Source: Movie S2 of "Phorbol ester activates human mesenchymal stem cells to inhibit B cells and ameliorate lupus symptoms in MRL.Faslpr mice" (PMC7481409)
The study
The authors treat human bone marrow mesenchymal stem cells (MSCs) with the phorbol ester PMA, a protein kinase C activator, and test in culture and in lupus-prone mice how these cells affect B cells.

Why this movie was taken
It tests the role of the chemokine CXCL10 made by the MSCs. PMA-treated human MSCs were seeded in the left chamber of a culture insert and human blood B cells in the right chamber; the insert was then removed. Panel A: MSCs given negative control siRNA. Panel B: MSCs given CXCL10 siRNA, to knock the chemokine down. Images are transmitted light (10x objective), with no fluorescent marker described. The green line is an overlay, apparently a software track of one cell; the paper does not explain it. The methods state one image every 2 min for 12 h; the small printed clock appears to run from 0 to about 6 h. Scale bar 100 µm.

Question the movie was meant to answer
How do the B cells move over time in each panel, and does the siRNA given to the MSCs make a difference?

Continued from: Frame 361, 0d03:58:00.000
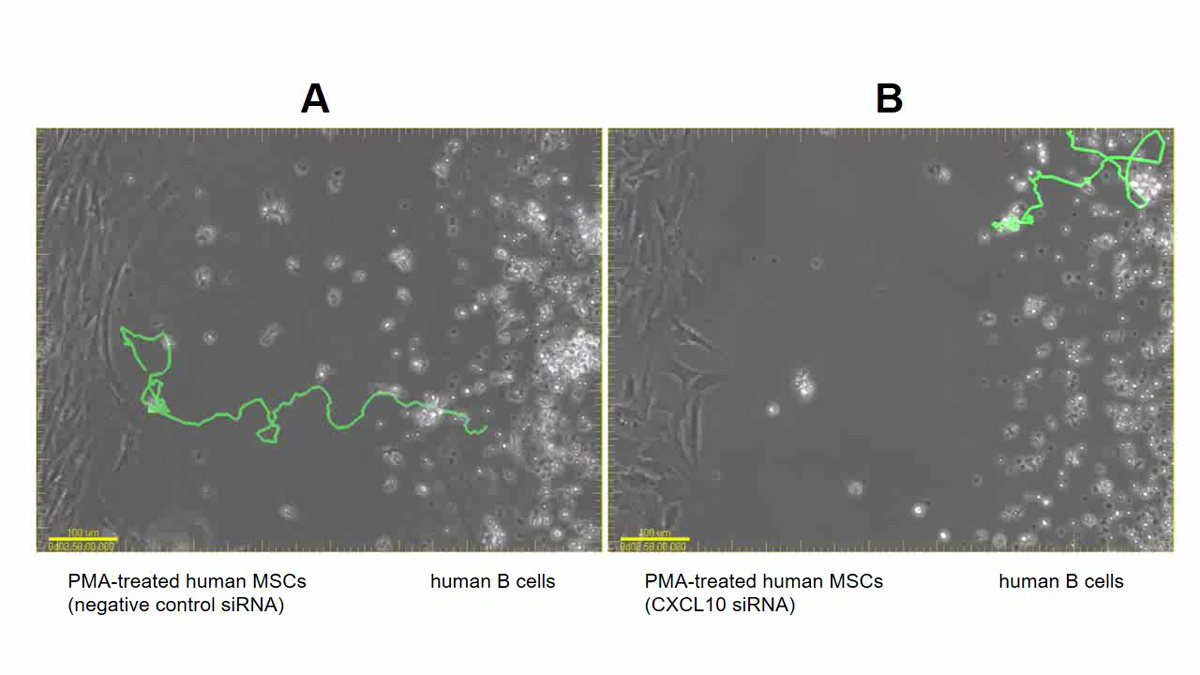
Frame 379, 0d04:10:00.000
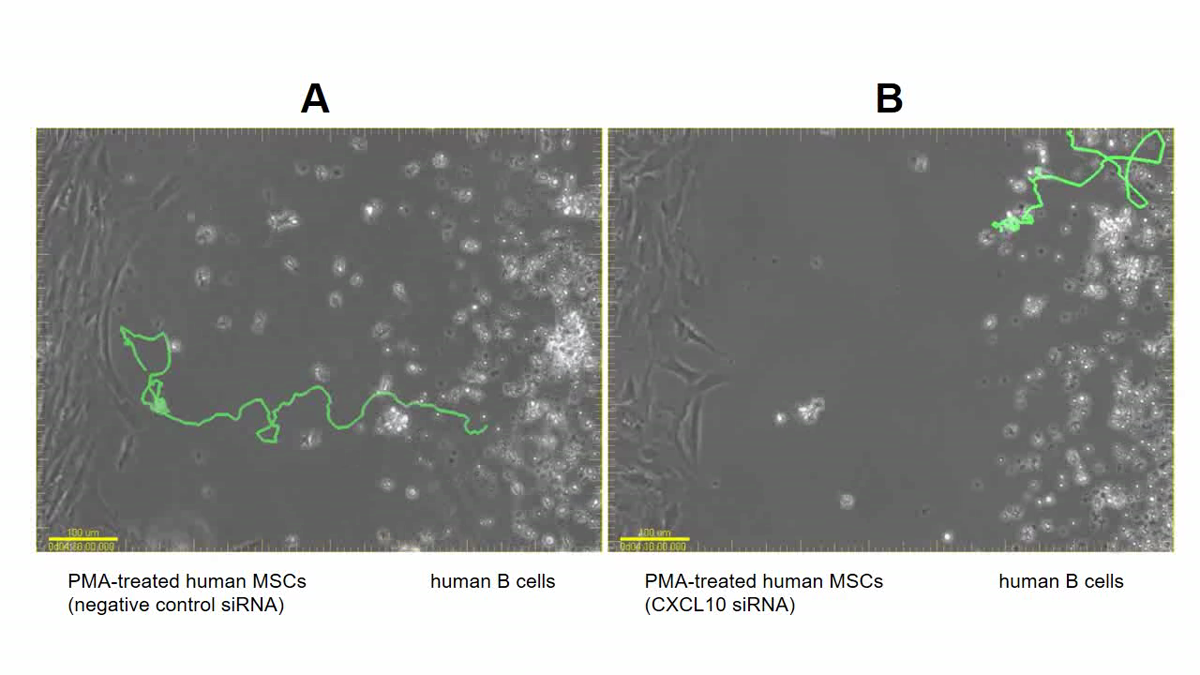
Directed entry picks up again with control siRNA, where separate B cells and clumps head different ways at once. The clearest mover, a single cell or tight pair, nets about 120 µm toward the MSCs in repeated bursts, near 10 µm/min and fast for a lymphocyte. A looser clump gains about 55 µm early, then tightens almost in place, suggesting that its cells first crawl and then pull together by adhesion. Another clump runs mostly parallel to the sheet, so steering is still uneven; the large aggregate does not advance, and the tracked cell stays beside the sheet.

Facing the CXCL10-silenced MSCs, the tracked cell continues its run, gaining some 65 µm toward the MSCs and coming up to the front, most of it before it slows. The leading cluster shifts about 40 µm sideways, early on, and ends nearer its former member without clearly rejoining it. A lower B cell slides along the gap and out of view, while an upper one gains about 30 µm. Silencing leaves motility intact, and even a straight approach to the front, but little net advance beyond it.

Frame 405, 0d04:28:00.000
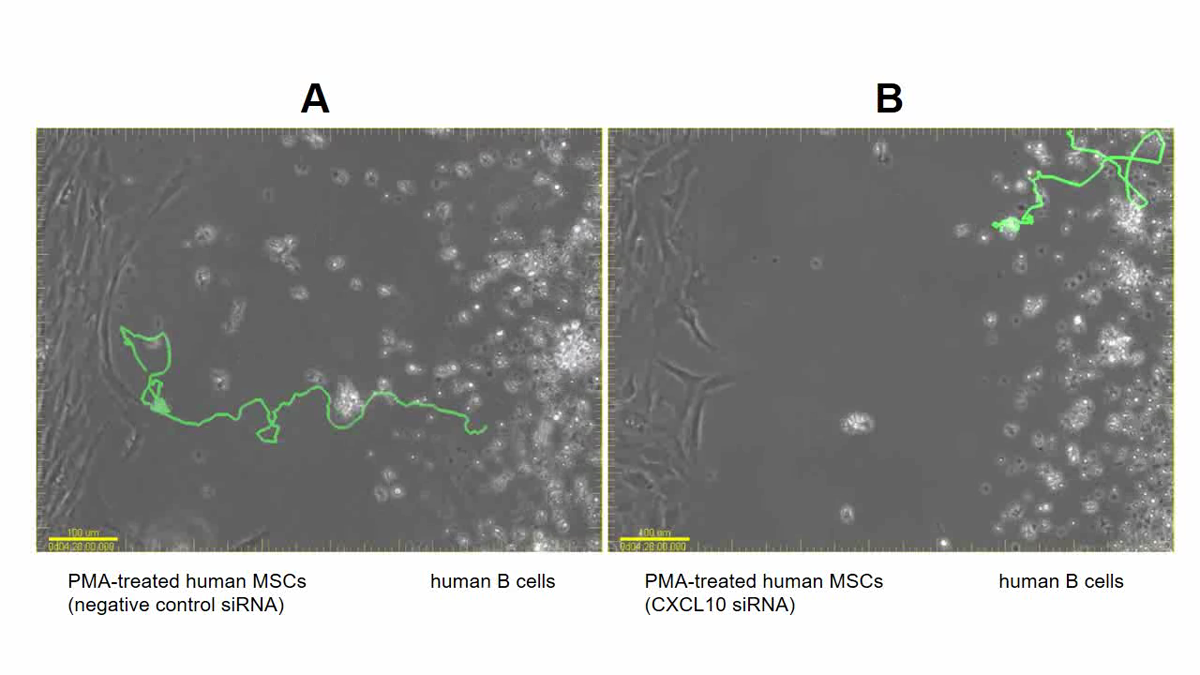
B cells are now adhering and crawling in opposite net directions. Facing the CXCL10-silenced MSCs, the leading cluster shifts about 35 µm inward, meets its former member and rejoins it, so the reunion that was unclear before is now visible. The combined clump then turns and retreats roughly 100 µm from the MSCs, in about the second half of the interval, and rounds up. Capture by weak adhesion, followed by a change in collective polarity, would fit. An upper B cell gains about 55 µm inward while a lower one hardly moves, which argues against general drift. The tracked cell, having reached the front, stops advancing and crawls about 45 µm along it instead.

With control siRNA, the compact gap clump gains about 70 µm, mostly in one late burst, then slides sideways. What is probably a single cell ahead of it advances some 130 µm more steadily. The tracked cell remains near the sheet and the large aggregate stays behind. This contrast supports more persistent steering toward control MSCs, though MSC density remains a confounder.

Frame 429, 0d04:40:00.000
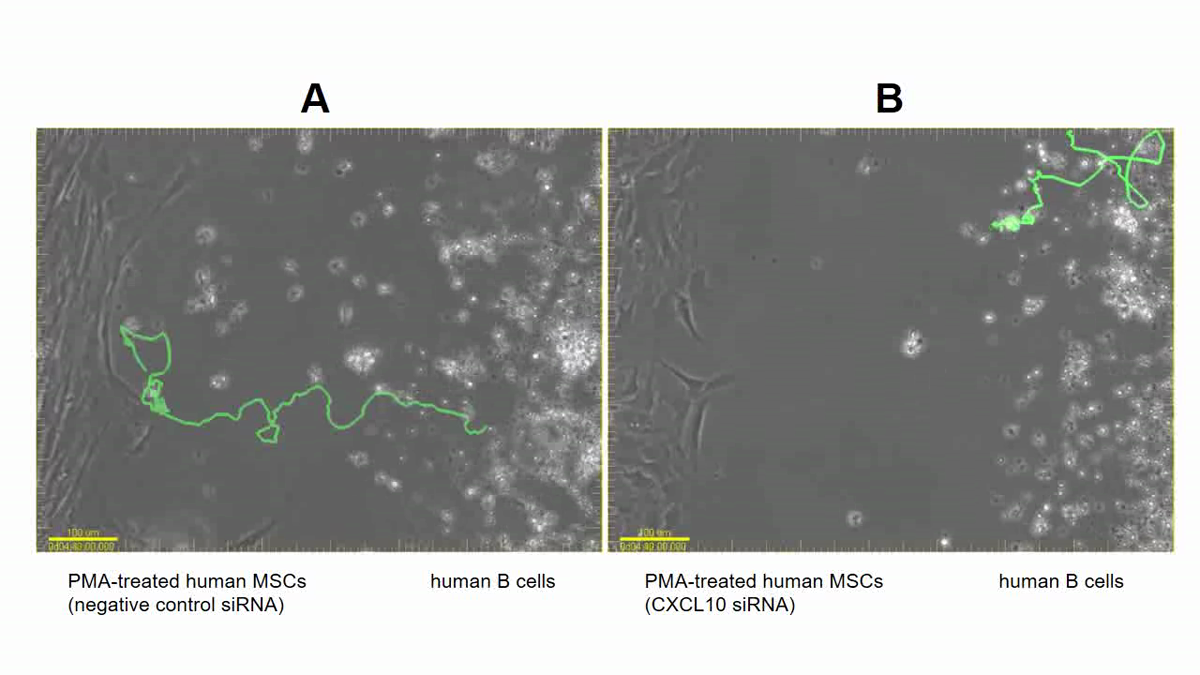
B cells keep crawling and re-sorting, and the difference between the cultures remains one of heading rather than motility. With control siRNA, the loose upper gap clump runs toward the MSCs, reaches an elongated neighbouring group by mid-interval, then opens out; the foremost cells are probably the same ones, some 80–110 µm closer. The compact clump instead moves about 65 µm mainly parallel to the sheet in the first half, stalls, and appears to shed one elongated cell. Cohesion is thus brief here, and traction from cells of differing polarity could pull such clumps apart. The single cell that led earlier parks, so advance still comes in bursts. Behind them, B cells gather into a second aggregate without entering.

Facing the CXCL10-silenced MSCs, the rejoined cluster retreats another 100 µm or so, then turns along the gap and edges slightly back. An upper cell ends about 30 µm further in. The tracked cell moves some 40 µm and joins the foremost clump at the front, where adhesion to its neighbours may now hold it; the front itself does not advance. This strengthens the reading of wandering over sustained attraction.

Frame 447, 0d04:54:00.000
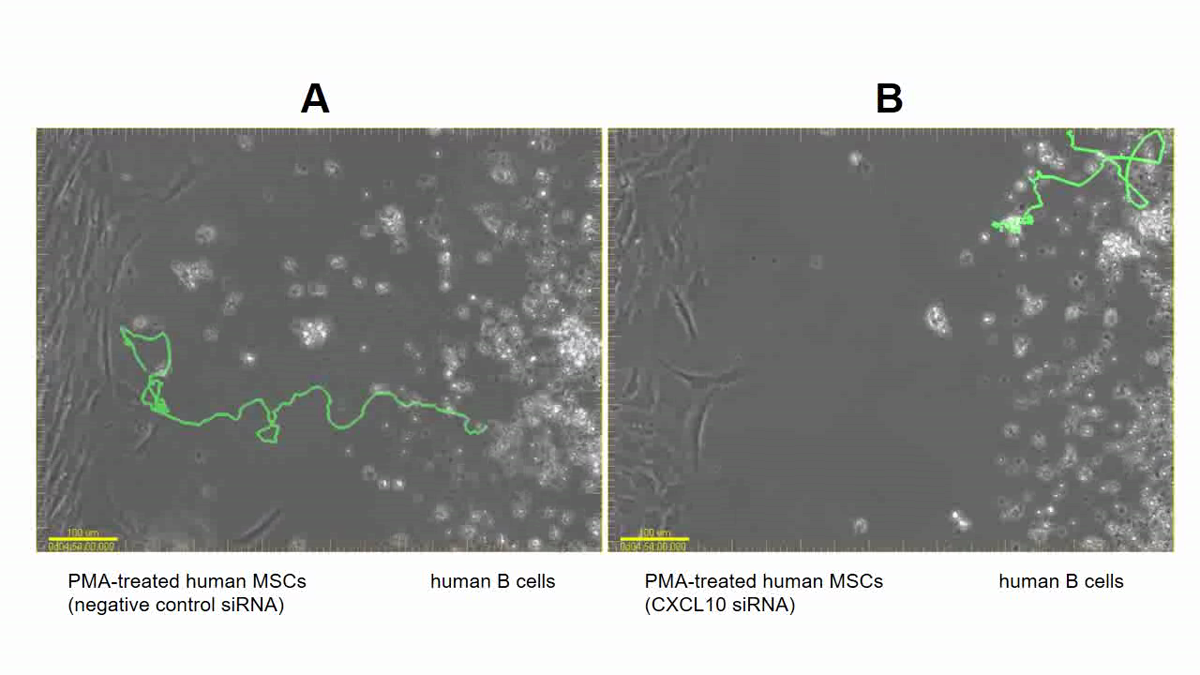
Control B cells keep gaining ground as groups, which suggests their steering toward the MSCs persists even as the groups re-form. The compact gap clump, which last moved mainly along the sheet, now gains roughly 65–70 µm inward, mostly after an initial pause, while swinging sideways. The second aggregate, which I had described as not entering, breaks up: a clump, probably from it, emerges and advances about 110 µm, with cells strung out behind. A cohesive aggregate can thus act as a reservoir from which motile B cells leave. Nearer the MSCs, the opened group gathers again with little advance, and the tracked cell stays beside the sheet.

Facing the CXCL10-silenced MSCs, the wandering cluster backs off another 35 µm while sliding along the gap early, then swings partly back. An aggregate at the front disperses without sending a clump inward, and another shifts along the front toward its neighbour. Regrouping therefore occurs in both cultures; net inward advance is again seen mainly in the control, although MSC density remains a confounder.

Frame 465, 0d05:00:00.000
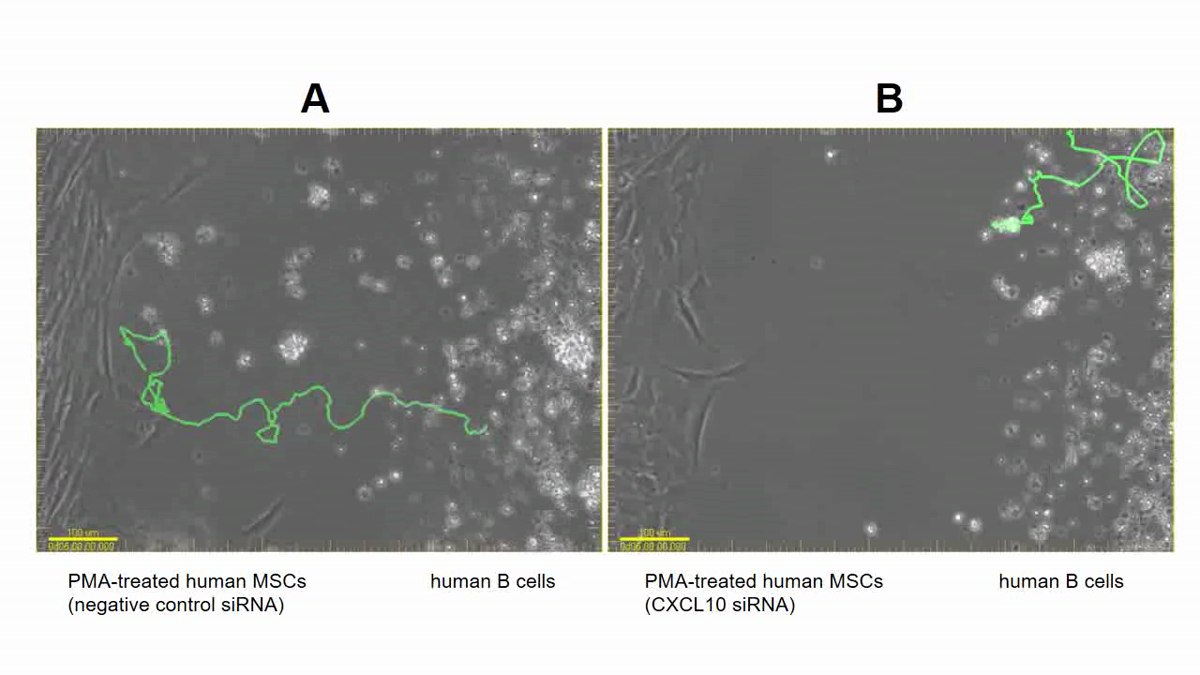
The two cultures diverge sharply in heading between 4:54 and 5:06 on the printed clock. With control siRNA, the upper clump, which emerged from the broken-up aggregate, runs about 100 µm toward the MSCs at a steady 8 to 9 µm/min, well within lymphocyte crawling speed, loosening and then rounding up again. The compact gap clump gains about 30 µm, and the opened group nearest the sheet some 35–40 µm, mostly later. The tracked cell crawls about 45 µm along the sheet, so it stays near the source without arresting. Behind them, the large aggregate tightens while its looser neighbour disperses.

Facing the CXCL10-silenced MSCs, the wandering cluster first shifts along the gap, then falls back to the front, ending roughly 100–150 µm further from the MSCs among other clumps; which one it became is uncertain. One upper cell stays in the near gap, the tracked cell remains within the front clump, and front cells coalesce into an aggregate.

The contrast fits weaker guidance without CXCL10. The retreating cluster briefly reaches almost 20 µm/min, the top of the range reported for B cells (PMC5895587), so some local drift of this loosely attached clump may contribute; the MSCs and single cells nearby do not shift with it.

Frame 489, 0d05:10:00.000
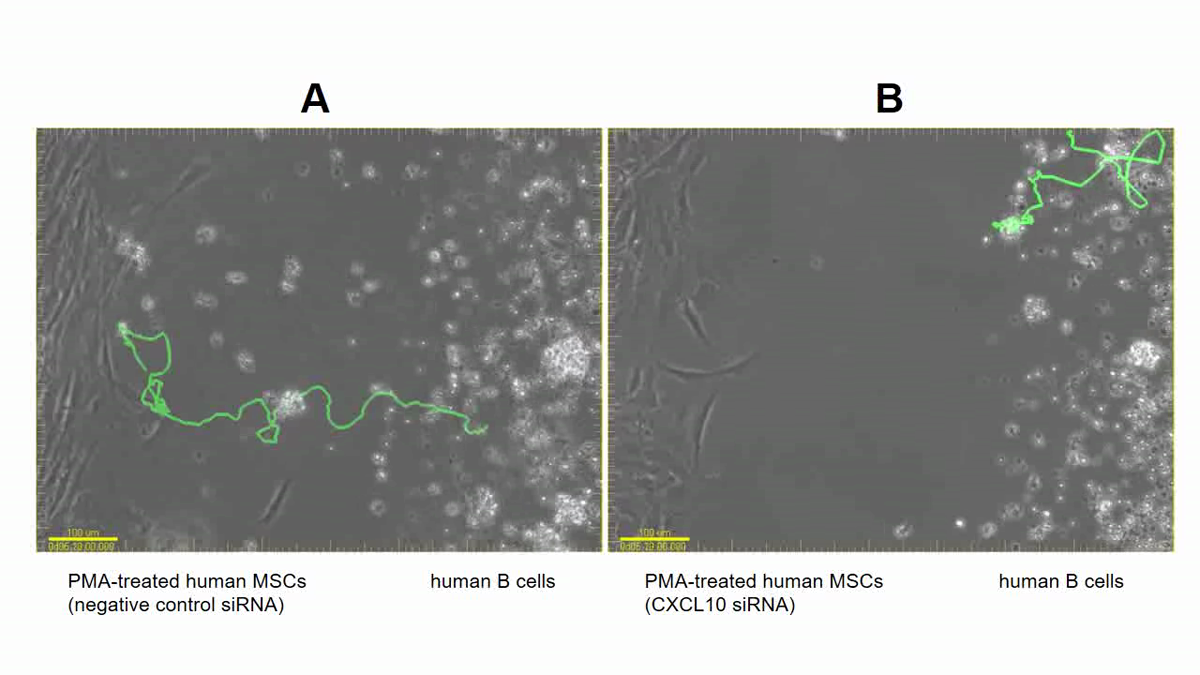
The B cells nearest the control MSCs finish their approach, while clumps further back move along the gap. The tracked cell crawls about 60 µm to the MSC edge, ending its lingering nearby; an adjacent group gains some 45 µm early, then parks. This fits guidance or retention close to the chemokine source. The compact clump instead slides roughly 80 µm parallel to the sheet in the first half and stalls, and the upper clump that led the last advance also heads along the gap and out of view. Further back, two aggregates form without entering.

Facing the CXCL10-silenced MSCs, one front clump loosens, splits and partly compacts again, a lower outlier steadily retreats about 45 µm, and the tracked cell stays in its clump. The largest aggregate shifts some 150 µm along and away from the gap, well over half of it within the last four minutes. If this is the same aggregate, it briefly exceeds 20 µm/min, above the usual range for B-cell crawling, so rolling or local drift may contribute. Single-cell headings are therefore stronger evidence for guidance than the largest clump displacements.

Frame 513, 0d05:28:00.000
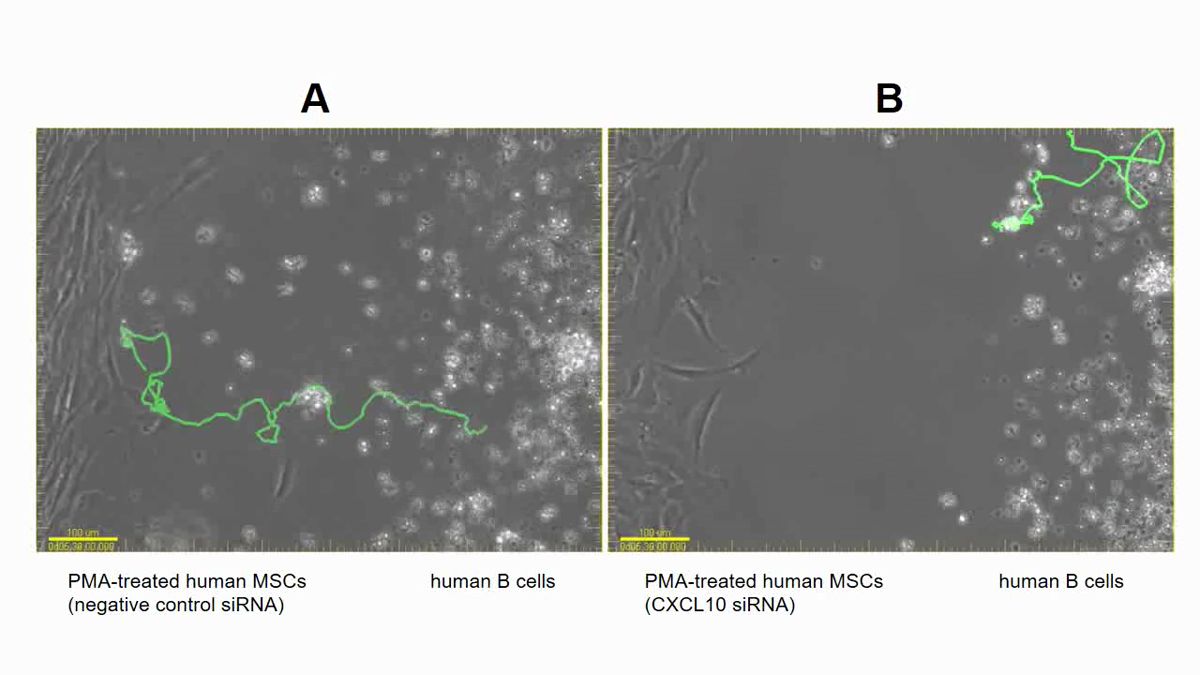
Recruitment toward the control MSCs has largely stopped, while cells already near them are retained. The tracked cell and neighbouring group stay beside the sheet, the group tightening slightly. The compact mid-gap clump instead backs away by about 40 µm. An upper clump re-enters view, probably the one that left, and travels some 60 µm, mostly along the gap and without approaching the MSCs. Retention near the source but wandering further out would fit a cue that is shallow or variable at mid-gap.

Facing the CXCL10-silenced MSCs, the largest aggregate loosens and slips out of view; one that is probably the same returns about 115 µm further along the edge of the field, a shift averaging only some 7 µm/min, so either crawling or drift could explain it. A lower cell or small group gains roughly 55 µm inward, mostly late, but the earlier lower outlier drops toward the edge of the field, the tracked cell stays in its clump and the gap remains nearly empty. Over this interval the cultures differ less in net advance than in how many B cells already occupy the gap.

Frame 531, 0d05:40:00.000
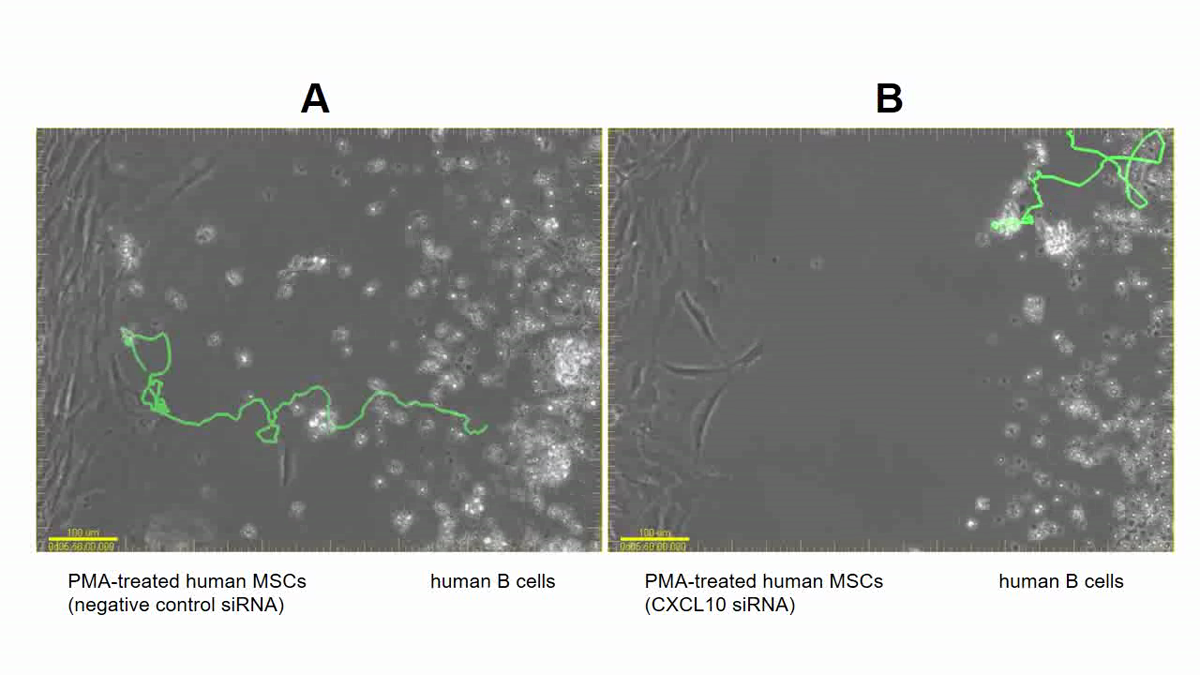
The strongest inward displacement is again on the silenced side, but it does not look like guided crawling. Facing the CXCL10-silenced MSCs, the large aggregate barely advances at first, then shifts inward in two jumps, ending about 140 µm closer and beside the tracked cell's clump. The last jump covers nearly 100 µm in about four minutes, some 24 µm/min. In other work most B cells crawl below 20 µm/min (PMC5895587), so rolling or local drift of a loosely attached mass is likelier than restored attraction. Its neighbours and the MSCs mostly hold. The lower cell or group that had gained ground touches another, then backs away by about 40 µm, so that gain was not sustained.

With control siRNA, the tracked cell and its neighbouring group remain beside the sheet. The compact mid-gap clump slides about 35 µm along the gap, while the upper clump probably joins another to form an elongated string. A second aggregate assembles behind. Retention near control MSCs thus continues without new directed entry.

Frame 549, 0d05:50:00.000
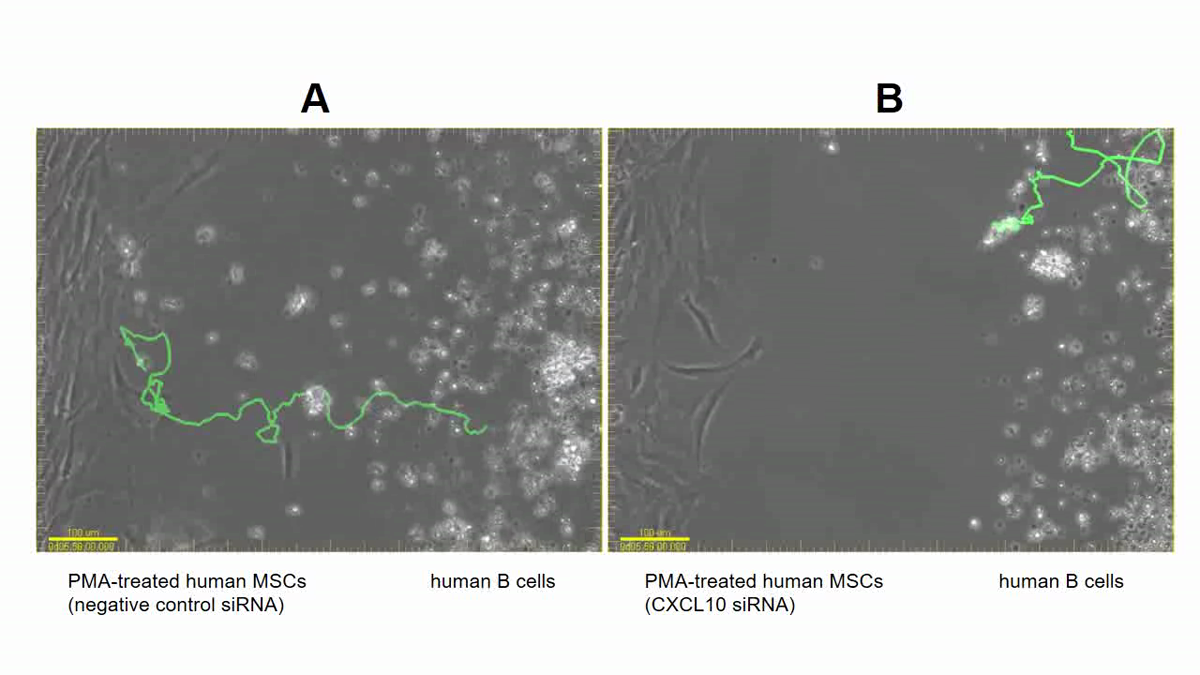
B cells near the control MSCs are now circulating locally and gathering, not advancing further. The tracked cell turns back from the MSC edge, crawling about 40 µm mostly along the sheet and only slightly away from it. It remains motile, so saturated chemokine signalling or loss of a clear gradient there explains its retention better than firm arrest. Its neighbouring group hardly moves. Out in the gap, the elongated string collapses into a compact clump early on, then settles some 50–60 µm along the gap. The mid-gap clump stretches, shifts some 30–40 µm sideways and rounds up. Adhesion and cell contraction could drive both, with little net approach.

Facing the CXCL10-silenced MSCs, the large aggregate first moves another 45 µm inward, then rounds up and gives back about 30 µm of it, so its approach is not sustained. The tracked cell's clump gathers cells on its MSC side and draws out into an elongated mass without leaving the front. One small cell or group enters view within the gap later on, its route unseen, so it cannot count as directed recruitment.

